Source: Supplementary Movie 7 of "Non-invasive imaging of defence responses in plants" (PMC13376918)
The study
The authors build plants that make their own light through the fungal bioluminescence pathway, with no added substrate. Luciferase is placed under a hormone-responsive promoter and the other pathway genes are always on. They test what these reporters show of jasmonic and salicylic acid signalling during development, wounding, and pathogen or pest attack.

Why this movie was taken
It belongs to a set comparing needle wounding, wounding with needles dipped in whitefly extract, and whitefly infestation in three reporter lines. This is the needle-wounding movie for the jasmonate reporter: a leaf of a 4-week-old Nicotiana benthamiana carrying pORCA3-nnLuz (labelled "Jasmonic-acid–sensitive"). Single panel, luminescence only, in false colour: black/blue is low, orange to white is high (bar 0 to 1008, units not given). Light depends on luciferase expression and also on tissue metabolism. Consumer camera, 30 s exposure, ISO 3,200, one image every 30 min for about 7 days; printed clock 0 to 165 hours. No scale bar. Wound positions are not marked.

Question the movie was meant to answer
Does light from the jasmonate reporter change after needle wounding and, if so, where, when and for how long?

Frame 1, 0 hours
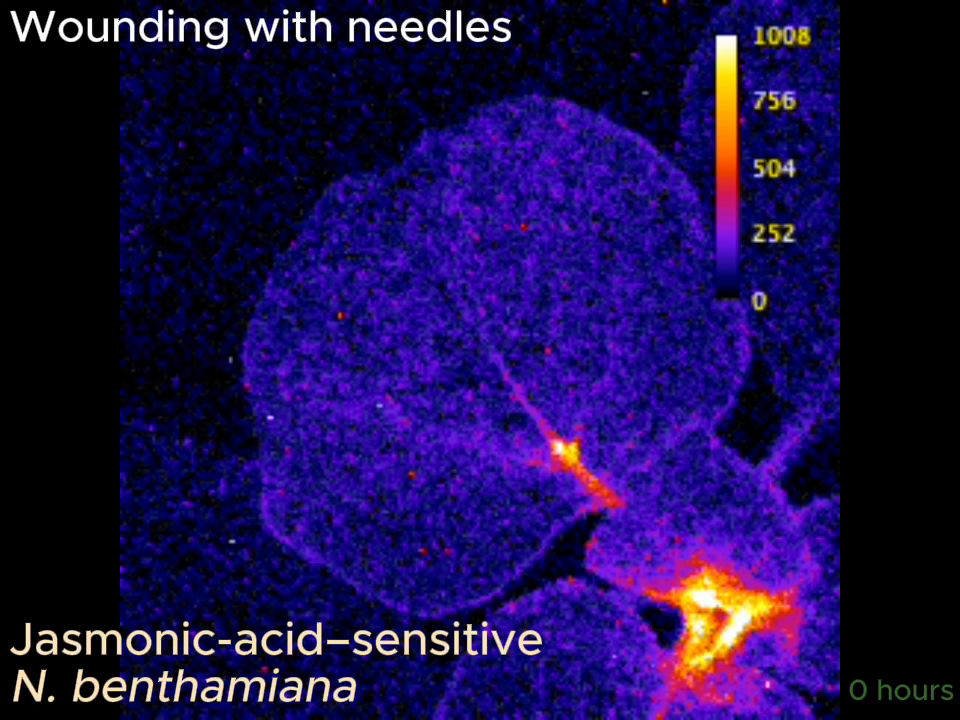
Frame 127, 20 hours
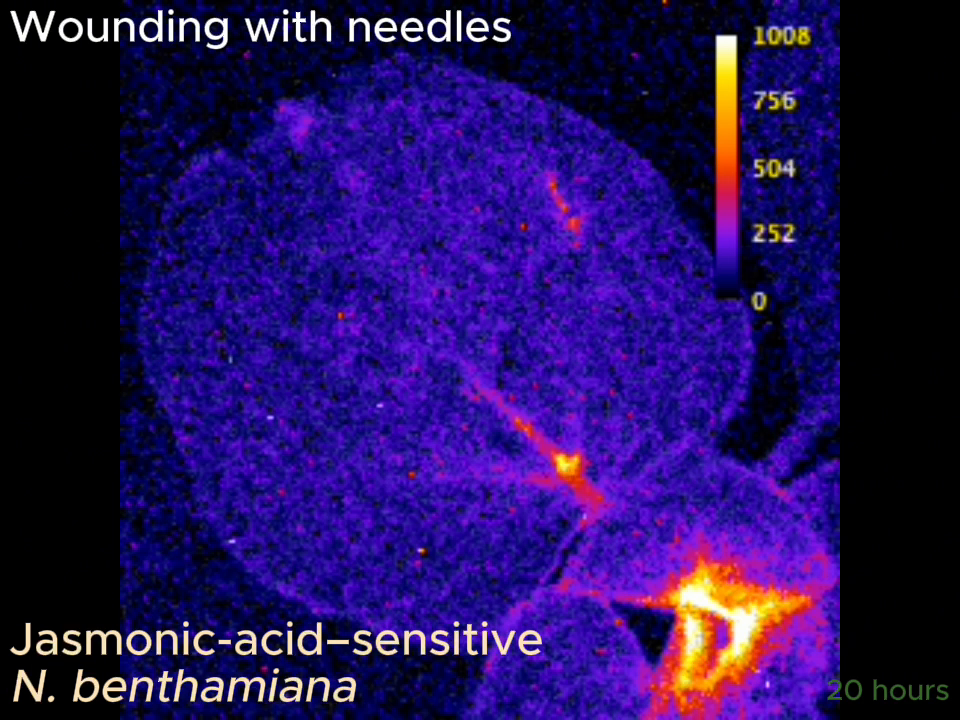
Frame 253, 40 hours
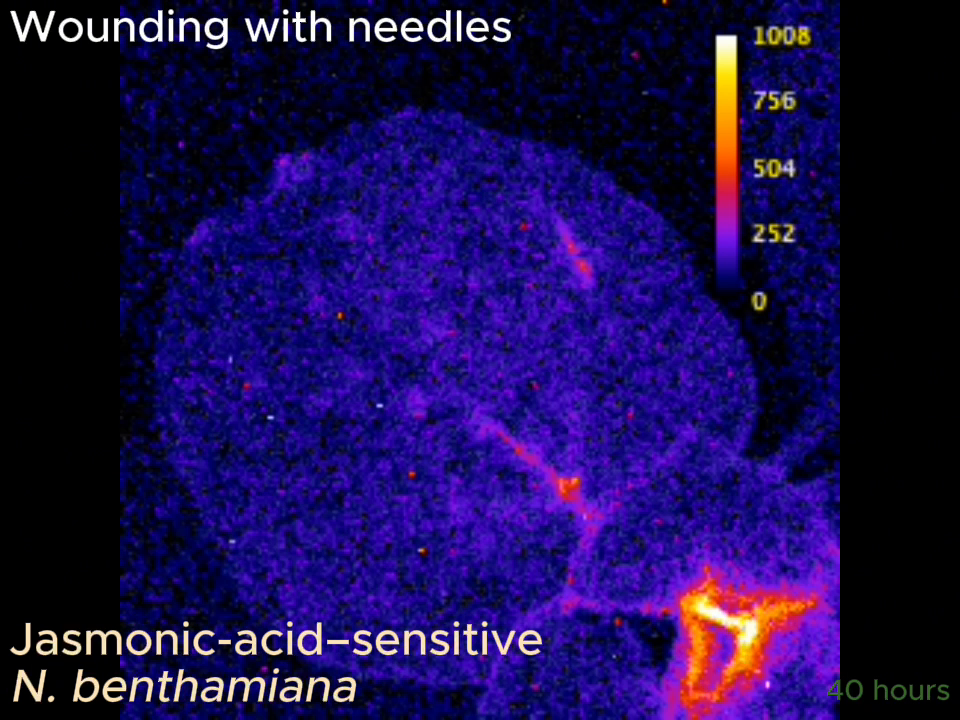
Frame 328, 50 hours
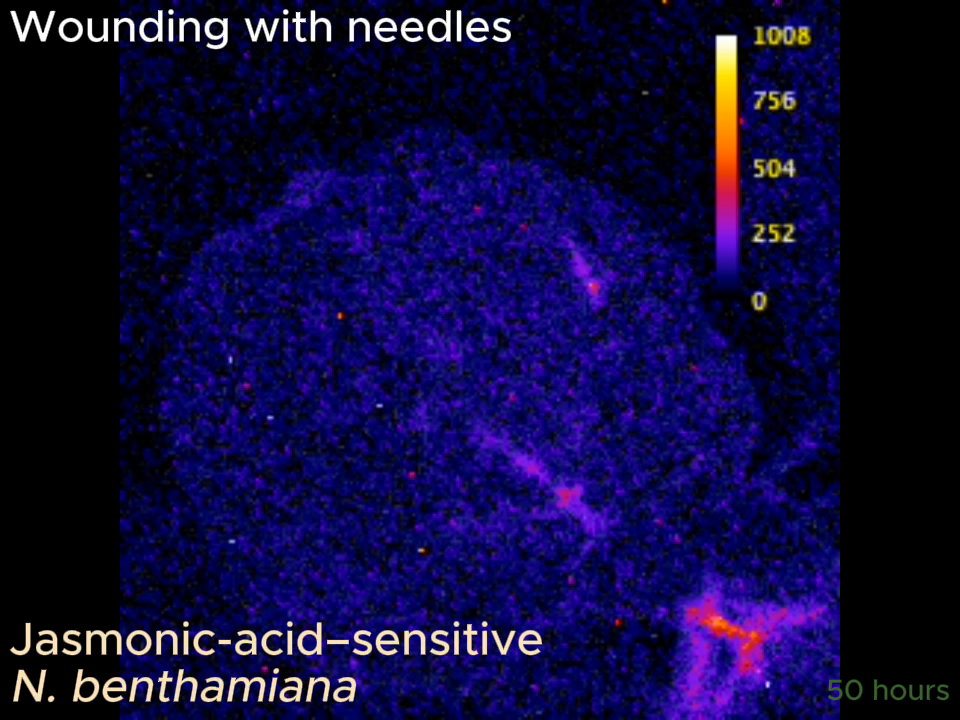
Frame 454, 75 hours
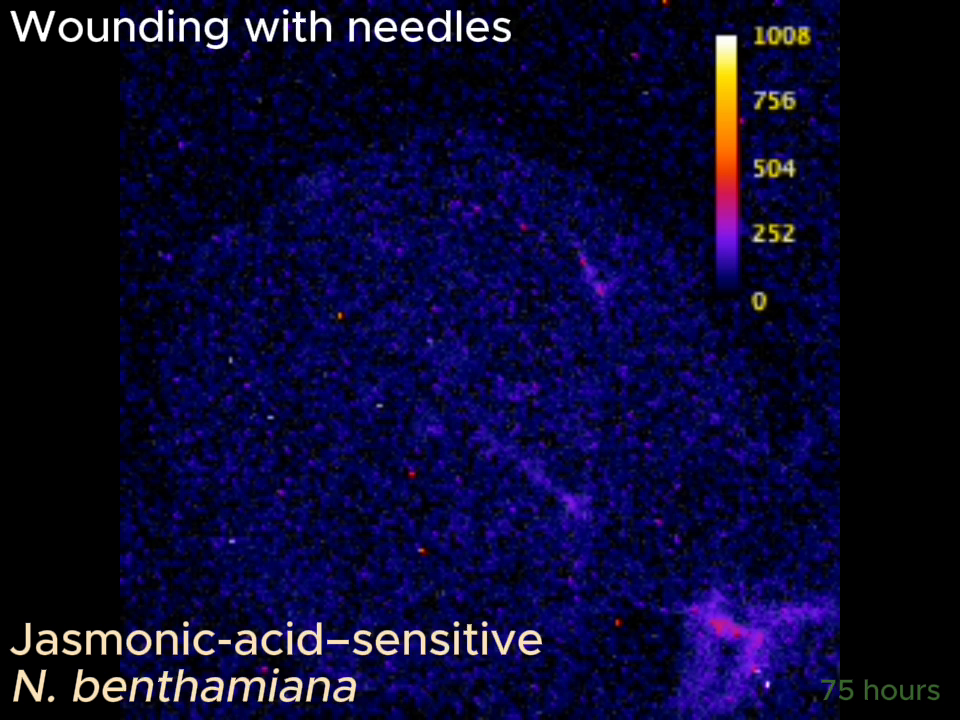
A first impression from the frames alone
Two kinds of presumed wound response: an early, strong, elongated strand and late, weak round haloes. Seen: one strand is faintly present by frame 29 and clear by frame 58, and remains the strongest new signal in the blade. Notes measured it at about 400-440 units by 20-33 h, while most round haloes emerge at 20-30 h and gain only 25-50 units. If all come from the same needling session, similar injuries gave very different speed and size of response. Inference: the strand may mark a punctured or crushed vein, where vascular cells have high jasmonate synthesis capacity, while mesophyll punctures respond weakly. The late haloes may instead be wound-induced phenylpropanoid supply, since an always-on companion also gains bright rims. Alternatively the strand is an unrelated tear or fold from handling.

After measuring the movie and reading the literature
One needle-pricked leaf, strong streak, faint late spots
In one needle-pricked leaf that glows when jasmonate signalling is on, a single short streak lit up about two hours into the recording and became twice as bright as the tissue beside it, while a few faint round spots appeared only about a day later; what caused the streak is not proven.

The leaf carries a light reporter for jasmonate and was pricked with needles before filming. The pricks are not marked, the veins are barely resolved and no hormone was measured at the streak, so cause can only be inferred.

The strand itself is real. I decoded the colours with the movie's bar and followed the strand as the leaf moved. For 1.5 h its position is ordinary lamina. It rises from 2 h, reaches 1.9 times its flanks by 8 h and 2.2 times at 20 to 35 h, then fades with the leaf while keeping its ratio to about 85 h. Four weak round spots, 30 to 50 units above their surroundings, come up between 18 and 28 h. The reader's numbers hold, for one strand in one leaf.

The claim of two kinds of response holds less well. A round spot at the leaf-tip notch is as early as the strand, and one weak spot is early too.

Is the strand a needle wound? Of about eight specks in the bright-field panel, one lies within about 5 px of it, but chance alone would do that 6 times in 100. A dim pocket at the kink looks like a hole. The onset fits the 2 to 3 h that the authors report for wounding. A needle hole beside a secondary vein is my best reading, but a scratch is not excluded, and the ridge from the vein junction is interrupted. Published work puts most wound lipoxygenases in veins; that makes the vein idea plausible without testing it.

The always-on needle leaf helps. It shows no new line at 8 h, where most injected lines of that strength were recovered, so general brightening is a poor explanation of the strand. But a few of its needle holes have round bright rims at 4 to 25 h. Those resemble the late spots, which therefore need not report jasmonate at all.

Repetition is untested. The only other needled jasmonate leaf opened shows no streak, but it is too dim for that to count. The unneedled jasmonate leaf shows none.

The paper displays the streak in Supplementary Fig. 13B without comment. Supplementary Fig. 14B, labelled salicylate reporter, appears to show this same leaf with the 0 and 20 h images exchanged, while Movie 10 shows another leaf. That row should not serve as the salicylate needle control. Fig. 2 has no image of this experiment.

Overall: a sound observation in one leaf, mostly expected biology, cause open.

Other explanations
1. Scratch or handling tear. For: linear, stronger than any other prick; speck overlap not significant. Against: no line or fold there in the low-resolution bright-field panel, which could miss a fine scratch. Probability 0.25.

2. Substrate supply (wound-induced phenylpropanoids) rather than promoter. For: authors say 35S plants brighten at infiltration sites. In Movie 4 a few small needle holes (about 3-4 by eye, of some 15-20) carry round bright rims at 4-25 h. My automatic median over 32 detected sites stayed near 1.0 to 35 h and rose to 1.1-1.33 at 60-75 h, but that detector included false sites and hid these early rims. Against, for the strand only: no new line in the 35S leaf at 8 h (max 0.26; strand 0.97; injected 0.62). At 20 h one candidate there (0.76) sits at the midrib base, where a young leaf has moved off it. Several 35S holes near secondary veins show no streak by eye. Probability 0.15 for the strand, 0.55 for the late spots.

3. Two separate classes of response. Against: early round tip spot and early h6. A range of injury depth and vein contact is simpler. Probability 0.15.

4. Geometry (thick or curled tissue). Against: it appears from null while flanks barely change, 140 to 156. Below 0.05.

5. Imaging artefact. Excluded: moves with the leaf and appears in Supp. Fig. 13B.

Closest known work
Nearest opened: PMC13376918 (source). Same: local wound-induced JA-reporter light in 2-3 h, and the streak is displayed. Left as new: only its description - onset 2-2.5 h, x2.2, over 80 h, linear - in one leaf.
PMC4931396 (opened by keyword passages). Three of four Arabidopsis 13-LOX genes expressed primarily in vasculature; LOX6-derived jasmonates or precursors move radially out of veins after wounding. Differs: crush wounding, transcripts and GUS, no live light or single punctures.
PMC10168036 (abstract opening only): crushed tomato central veins, lipid mapping; not signalling.
PMC4338584 (abstract only): Jas9-VENUS live JA sensor; fluorescent, Arabidopsis.
No paper found comparing vein and interveinal needle pricks in a live jasmonate reporter (titles and abstracts of open papers only).

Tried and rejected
First strand track was lost at about 13 h when the plant was displaced; redone with hand-placed seeds. A clean two-class split was rejected. Vein continuity was tested and found broken. Speck overlap was tested against chance: 0.06, not significant. My first statement that 35S rims appear only by 60-75 h was wrong: close viewing shows a few at 4-25 h. Injection tests: at 8 h, 12 lines per movie included failures even in good leaves (worst -0.25 in Movie 7, -0.28 in Movie 4), some probably on midrib or bright veins; Movie 8 is too dim for a negative to count. Literature searches on needle puncture and midrib wounding gave nothing closer.

